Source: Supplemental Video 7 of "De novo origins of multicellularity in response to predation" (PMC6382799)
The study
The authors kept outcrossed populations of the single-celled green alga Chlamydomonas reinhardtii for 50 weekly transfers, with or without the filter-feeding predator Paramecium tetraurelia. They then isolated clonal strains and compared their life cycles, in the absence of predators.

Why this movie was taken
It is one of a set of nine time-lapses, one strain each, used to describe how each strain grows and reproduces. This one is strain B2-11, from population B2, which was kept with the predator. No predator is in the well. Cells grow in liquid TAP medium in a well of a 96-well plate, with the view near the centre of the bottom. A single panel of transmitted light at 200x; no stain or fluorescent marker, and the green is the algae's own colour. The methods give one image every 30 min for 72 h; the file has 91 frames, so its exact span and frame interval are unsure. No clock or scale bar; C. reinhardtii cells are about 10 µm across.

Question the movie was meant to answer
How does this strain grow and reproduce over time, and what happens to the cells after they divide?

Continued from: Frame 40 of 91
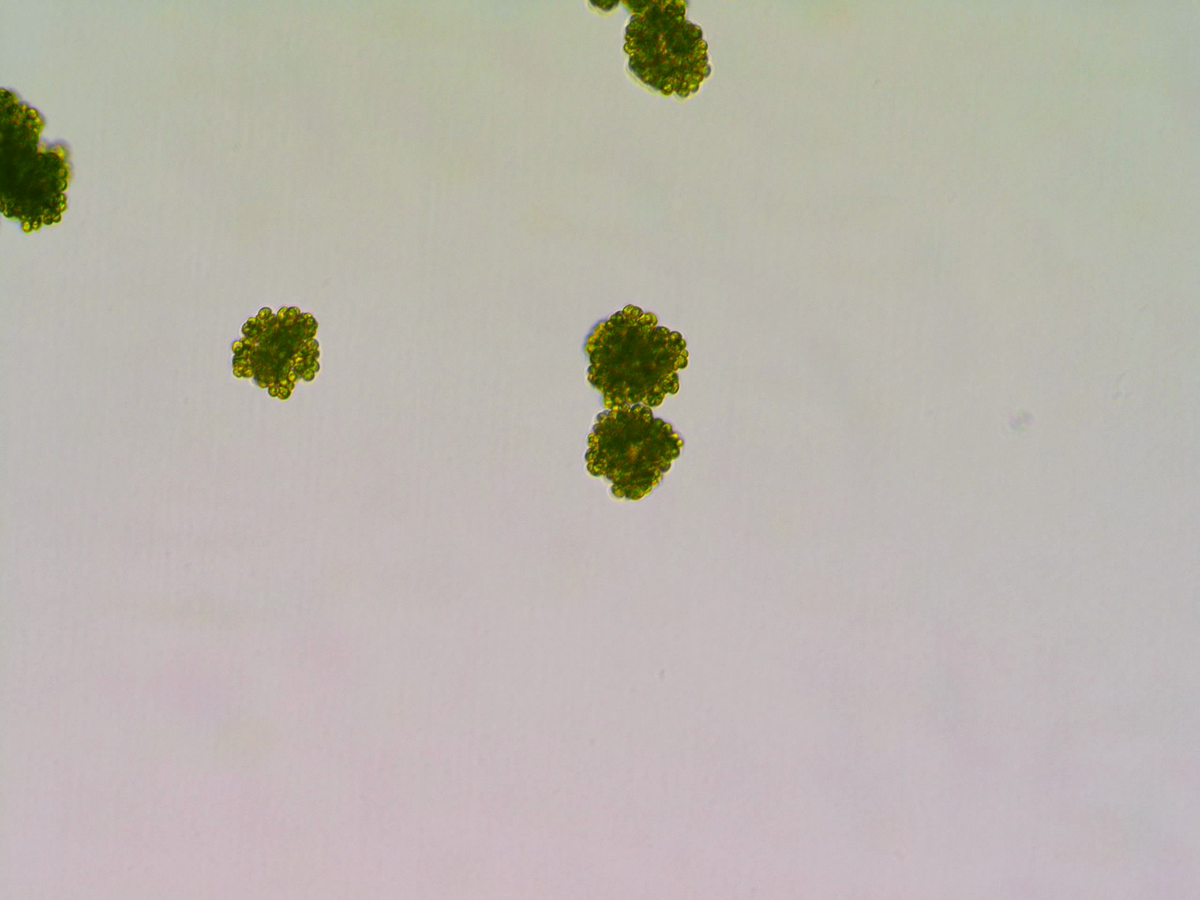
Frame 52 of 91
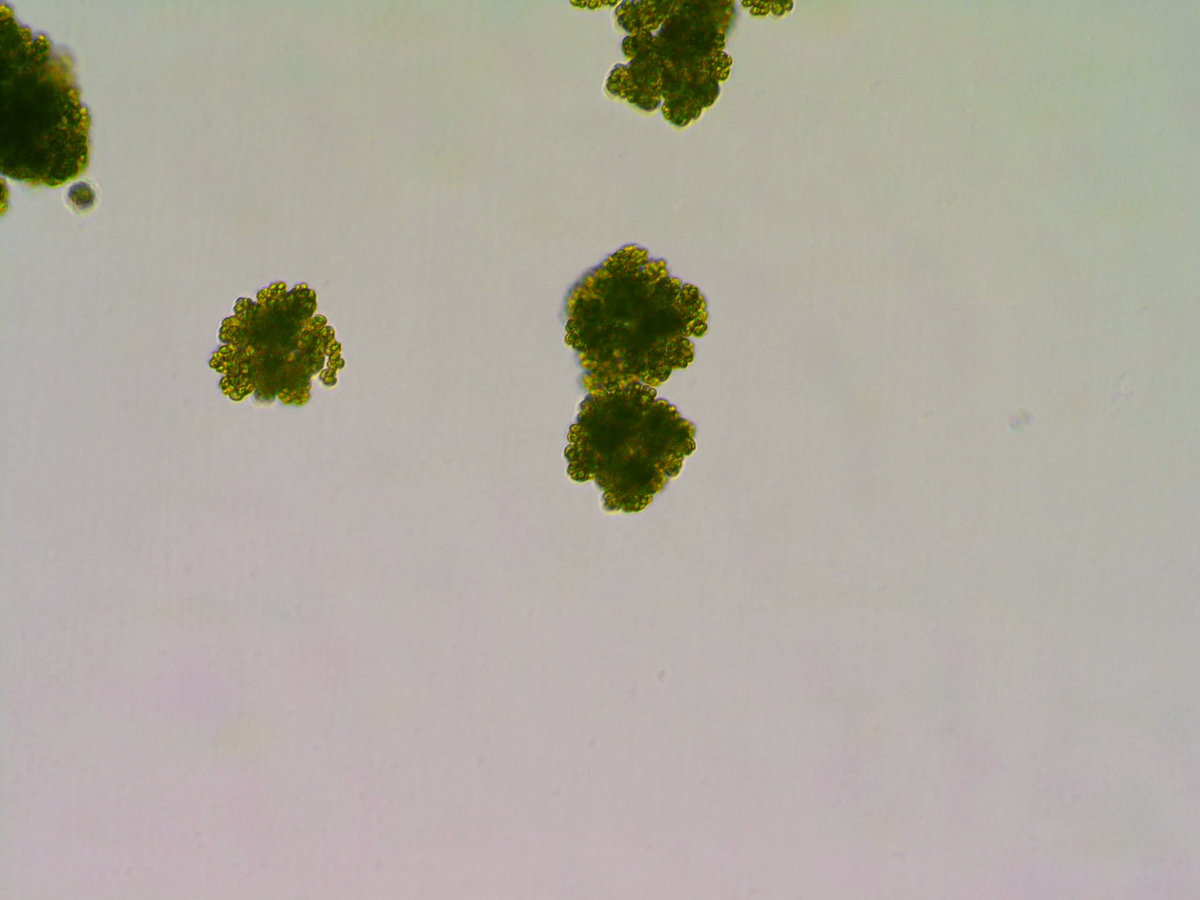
The colonies have grown and divided again, and their attachments are now loosening in places. The three central colonies widen by roughly 35 to 40%. In the isolated colony, many rounded rim cells cleave into knots of smaller ones from about frame 44 to 48, a third visible round with the daughters kept. The upper member of the pair is pushed away from its neighbour, but a bridge of cells still joins them.

In the isolated colony, a short string of cell packets peels partly off the rim from about frame 48, still tethered at one end. Crowded, growing daughters probably strain the weakest wall or matrix links. The upper-edge colony likewise opens into lobes separated by notches.

Beside the side-edge colony, a small rounded body appears abruptly at the rim at frame 43, partly hidden by it and at a different height, and looks separate by frame 52 as the colony draws away. It could have been carried out from beneath the colony or have settled there from elsewhere. It is more than twice as wide as a typical rim cell and looks internally divided from about frame 48, so a small packet of daughters is likelier than one cell. A thin link could be missed. This is the first candidate for release, but its parent is not established. No wholesale hatching is seen.

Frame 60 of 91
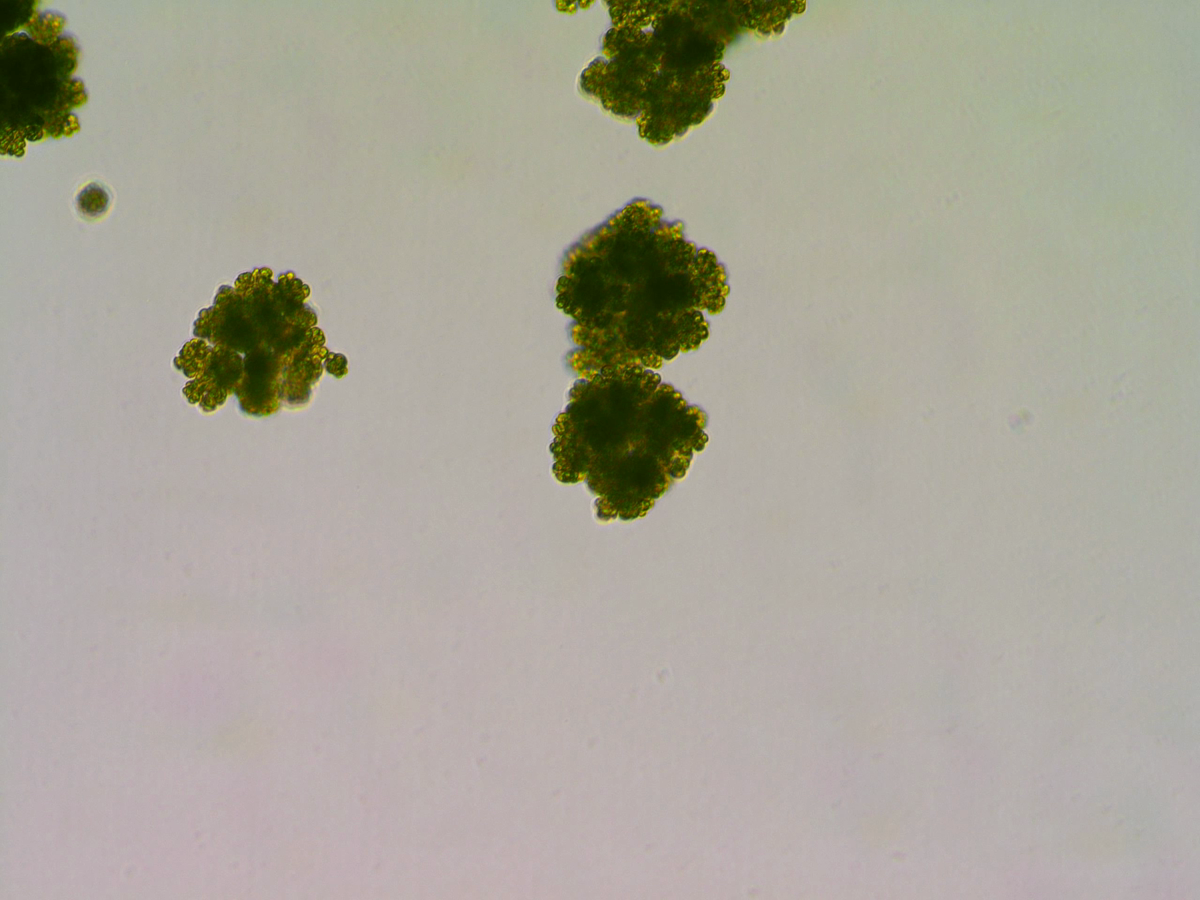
The colonies keep growing as attached groups, but one propagule-like body is now clearly separate. The three central colonies widen by nearly 20%, around 65% more volume if depth keeps pace. The pair's centres are again pushed apart while the bridge of cells holds. Rim knots persist, so growth and division probably overlap, but no synchronous round stands out.

In the isolated colony, the loose string gathers abruptly into a small knob by frame 53, then stays on a narrow neck. Tension or recoil after a link broke is likely; its cells are not released. A deepening notch also begins to set off a lobe on the opposite side, probably where links between cell families are weakest.

The rounded body shifts sideways by about a third of its width between frames 53 and 54, just as the side-edge colony jolts, so a last thin link or stirred fluid may have coupled them until then. It then moves little while the colony withdraws further, which strengthens the case for detachment. The body also widens by nearly 20%, keeping pace with the colonies, so it is alive and growing. It neither swims away nor disperses into daughters, which fits a small non-motile packet of cells. Release here is rare and piecemeal, not wholesale hatching.

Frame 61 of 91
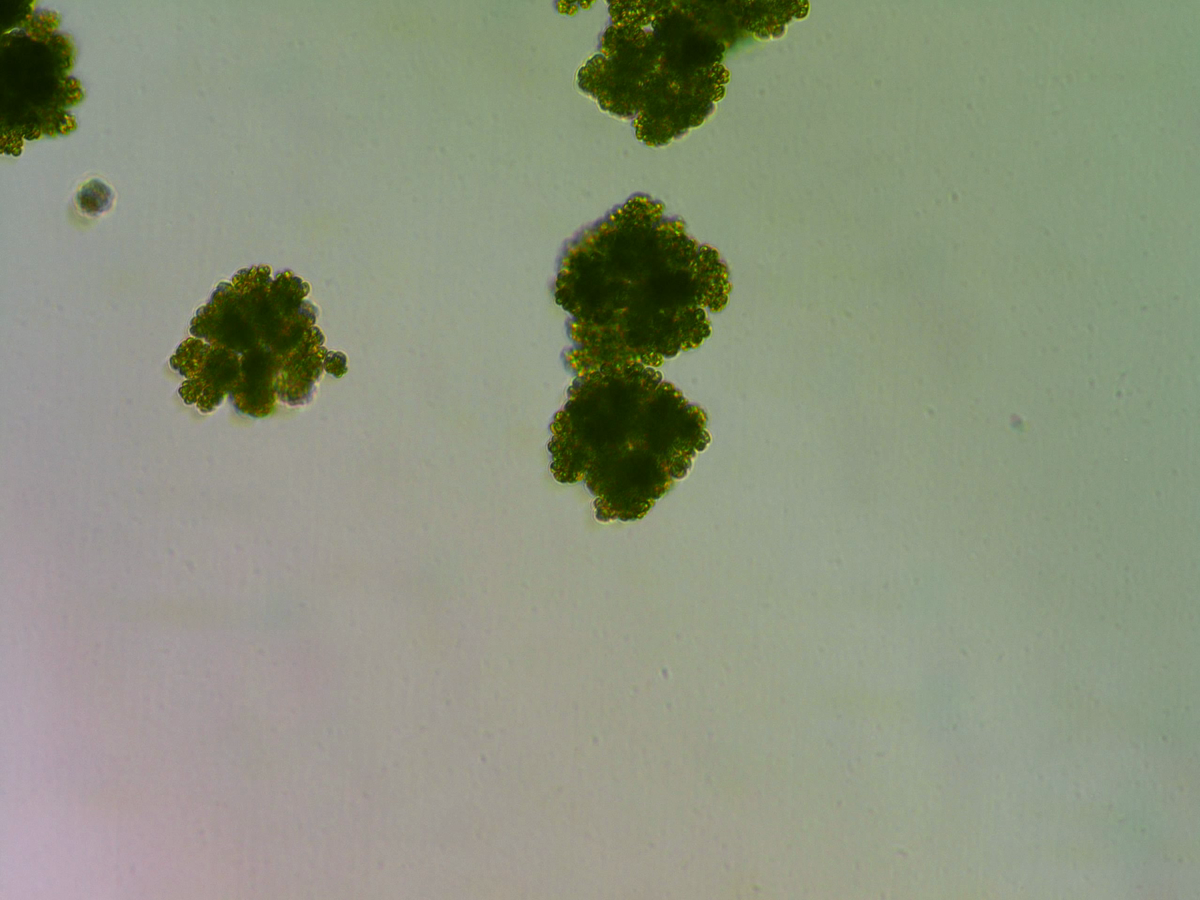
The colonies show no clear biological change over this single interval: the same families of rim cells stay in place, the bridge still joins the pair, and the isolated colony keeps its knob on the narrow neck. The neck has now held since about frame 53, so a few remaining links, probably wall remnants or matrix, are enough to keep a small family of cells attached. The notch on the opposite side of that colony has not visibly deepened, which fits a slow separation driven by growth rather than a sudden breakup.

The side-edge colony and the detached body both stay almost where they were, so this interval says nothing more about a tether. The body again neither swims off nor releases daughters. It looks paler and less green, but the lighting and focus changed across the whole field, so this is not evidence that it is losing chlorophyll or dying.

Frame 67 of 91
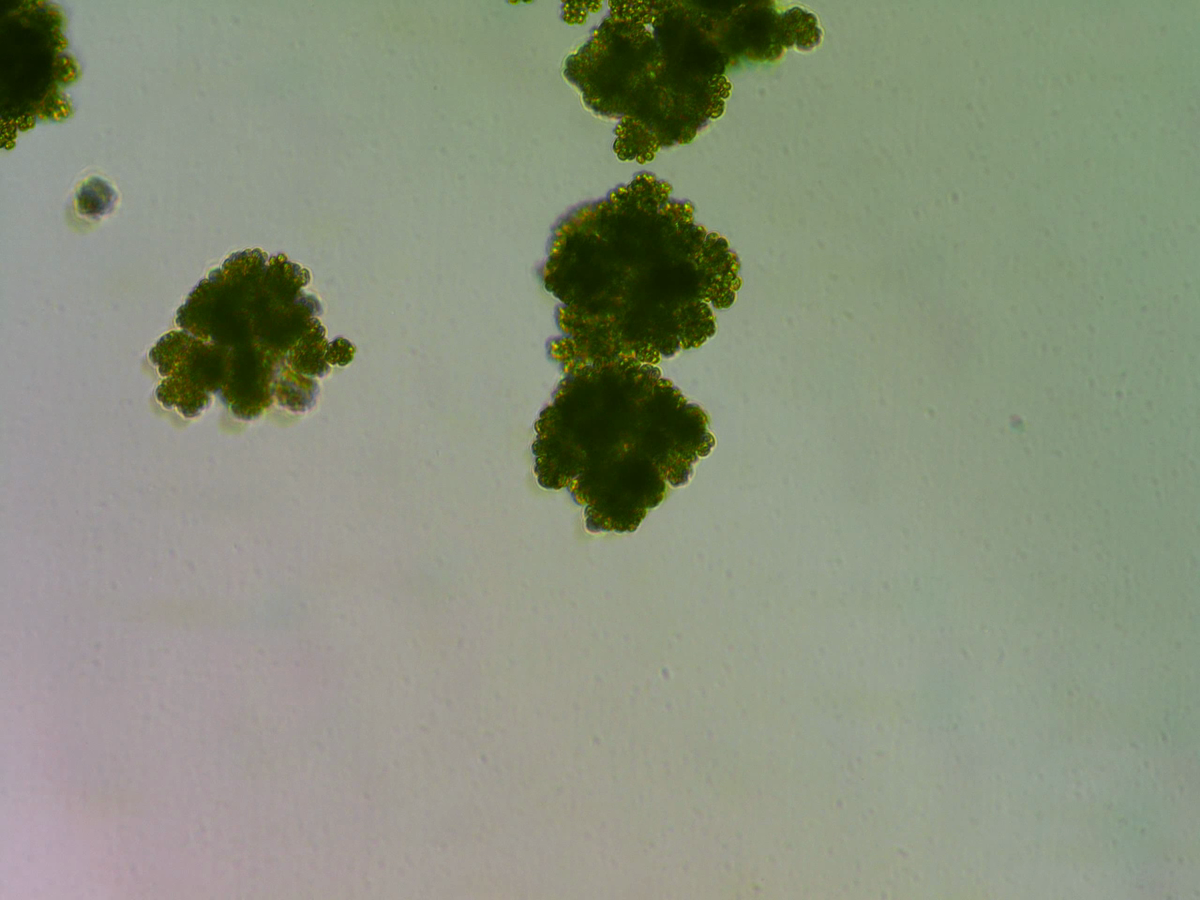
The colonies keep growing while splitting into lobes that stay attached. The three central colonies widen by about 12%, or around 40% in volume if depth keeps pace, and the bridge still holds the pair together.

In the isolated colony, the lobes opposite the knob spread outward gradually. Next to the knob, a lobe that was already pale and blurred, and so probably at another height, separates from its neighbour abruptly between frames 66 and 67: a gap opens, the lobe blurs further and the knob swings slightly. Probably a strained link between cell families gave way and the lobe tilted, though it is not released. The knob's neck still holds.

The upper-edge colony pushes out a rounded knot of cells that narrows at its base from about frame 64, resembling an early stage of the isolated colony's knob. It now nearly reaches the pair, so any contact would come from growth rather than swimming cells aggregating.

The detached body widens by about 13%, the same pace as its neighbours, and its outline becomes angular as lobes form, so it is a growing packet of cells rather than an arrested or dying one.

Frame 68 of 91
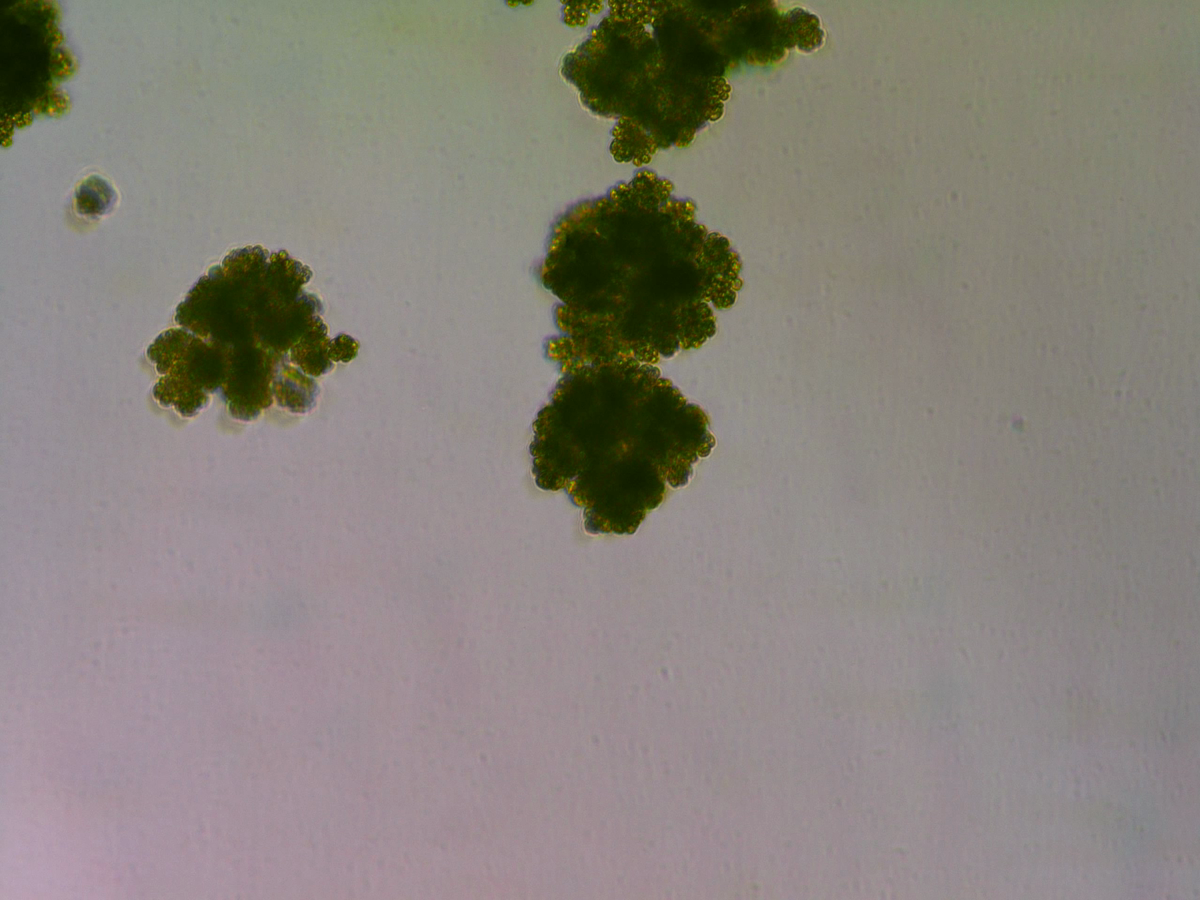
The colonies do not visibly grow or divide over this single interval, but the sudden opening in the isolated colony persists, so it was a real rearrangement and not a momentary focus artefact. The displaced lobe stays beside its parent colony, still pale and blurred, as expected if it now sits at a different height; loss of chlorophyll is a less likely reason for such an abrupt change. It does not drift away, so some wall or matrix links probably still hold it, although a freed lobe resting on the well bottom could look the same. The neighbouring knob keeps its narrow neck.

The upper-edge colony's knot still stops just short of the pair, and the bridge within the pair holds. The detached body neither moves off nor divides. No cells are seen swimming free, so after the link probably gave way, the colony has not gone on to break apart.

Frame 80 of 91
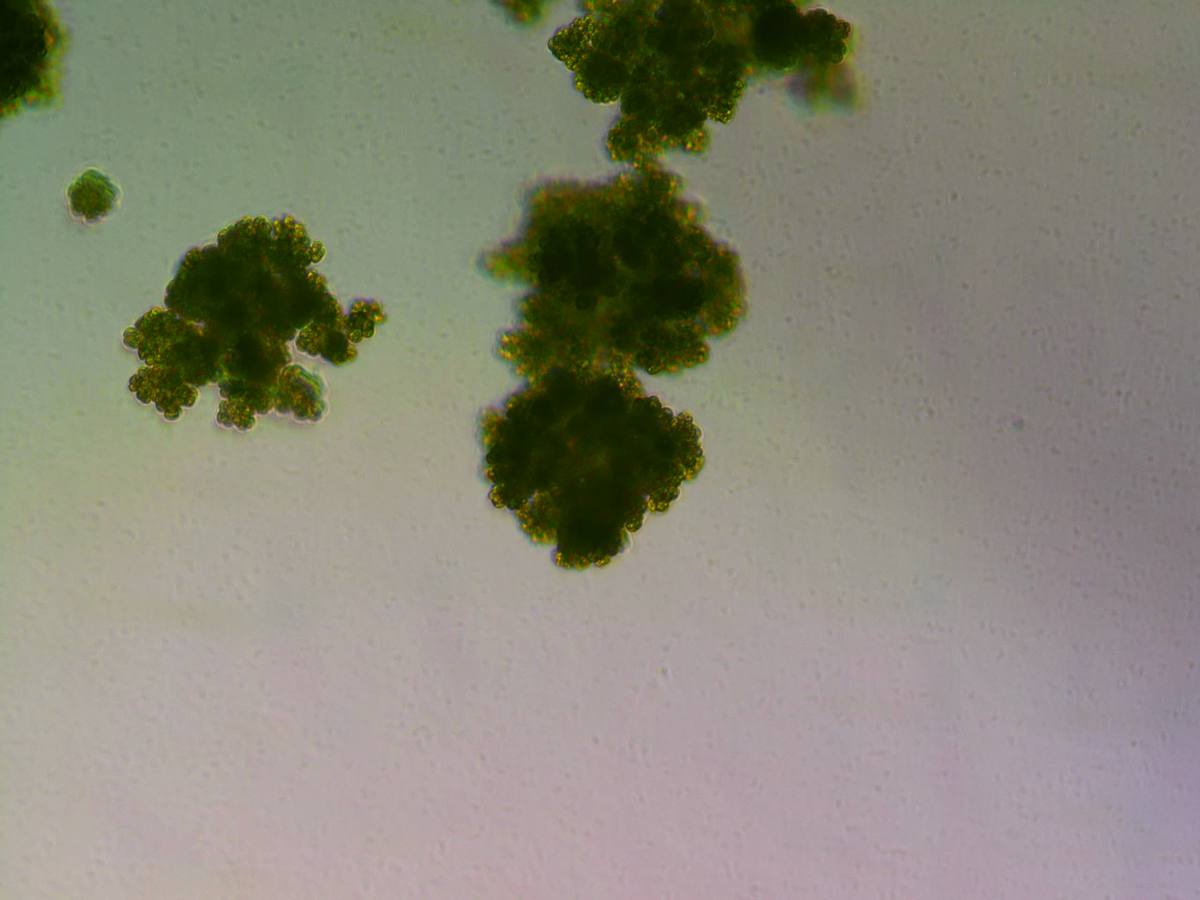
The colonies continue to grow as clonal groups, with attached lobes spreading outward. The isolated colony and the lower member of the pair widen gradually by about 20%, or some 70% in volume if depth keeps pace. The isolated colony's knob enlarges into a cluster of distinct rounded cells, so its cells are still growing and probably dividing, yet it stays attached. The displaced lobe stays beside its parent and looks green again as focus and lighting change, which fits tilting rather than chlorophyll loss.

The upper-edge colony's knot meets the pair by about frame 70, making a chain of three. This contact comes from growth, and need not mean adhesion. Blurred lobes also emerge from the upper-edge colony and the pair's upper member, probably growing at another height.

The detached body widens by about a quarter, at least as fast as the isolated colony, and now looks green and lobed. A healthy packet of cells that grows as a new colony after separating is the best reading, although its cells are not sharply resolved. No wholesale hatching is seen.

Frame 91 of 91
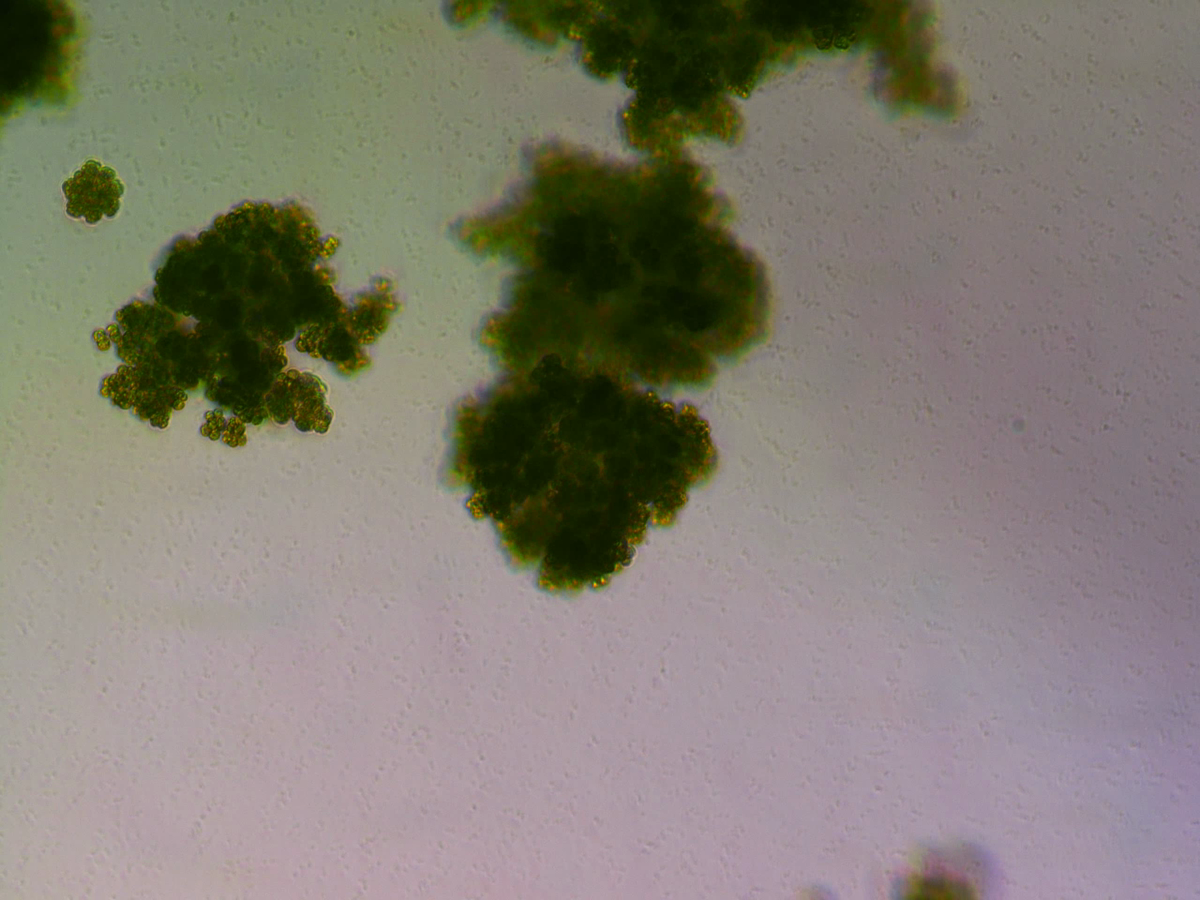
The detached body is now resolved as a young colony: about eight lobes, each of several small cells, around a dense centre. It has widened by a further fifth or so since frame 80 and has more than doubled in width since it first stood clear of the side-edge colony. It is now about twice as wide as the isolated group was at frame 1, so it is a viable multicellular propagule that has probably grown and divided after separating. Because the sharper view comes from a focus change, its divisions cannot be timed.

The isolated colony and the pair widen by about 15 to 20%, so growth has not visibly stalled. The isolated colony's displaced lobe comes into focus as healthy-looking rounded cells, supporting tilt over chlorophyll loss. A nearby knot of cells now hangs by a very narrow junction, and a smaller packet on the opposite flank looks almost free; either could be a future propagule, though release is not seen. The upper-edge colony spreads further and keeps touching the pair.

Another group enters at the lower edge from about frame 82, by growth or drift from outside the view. Across the movie, daughters mostly stay attached through successive divisions; no wholesale release of single cells is seen.

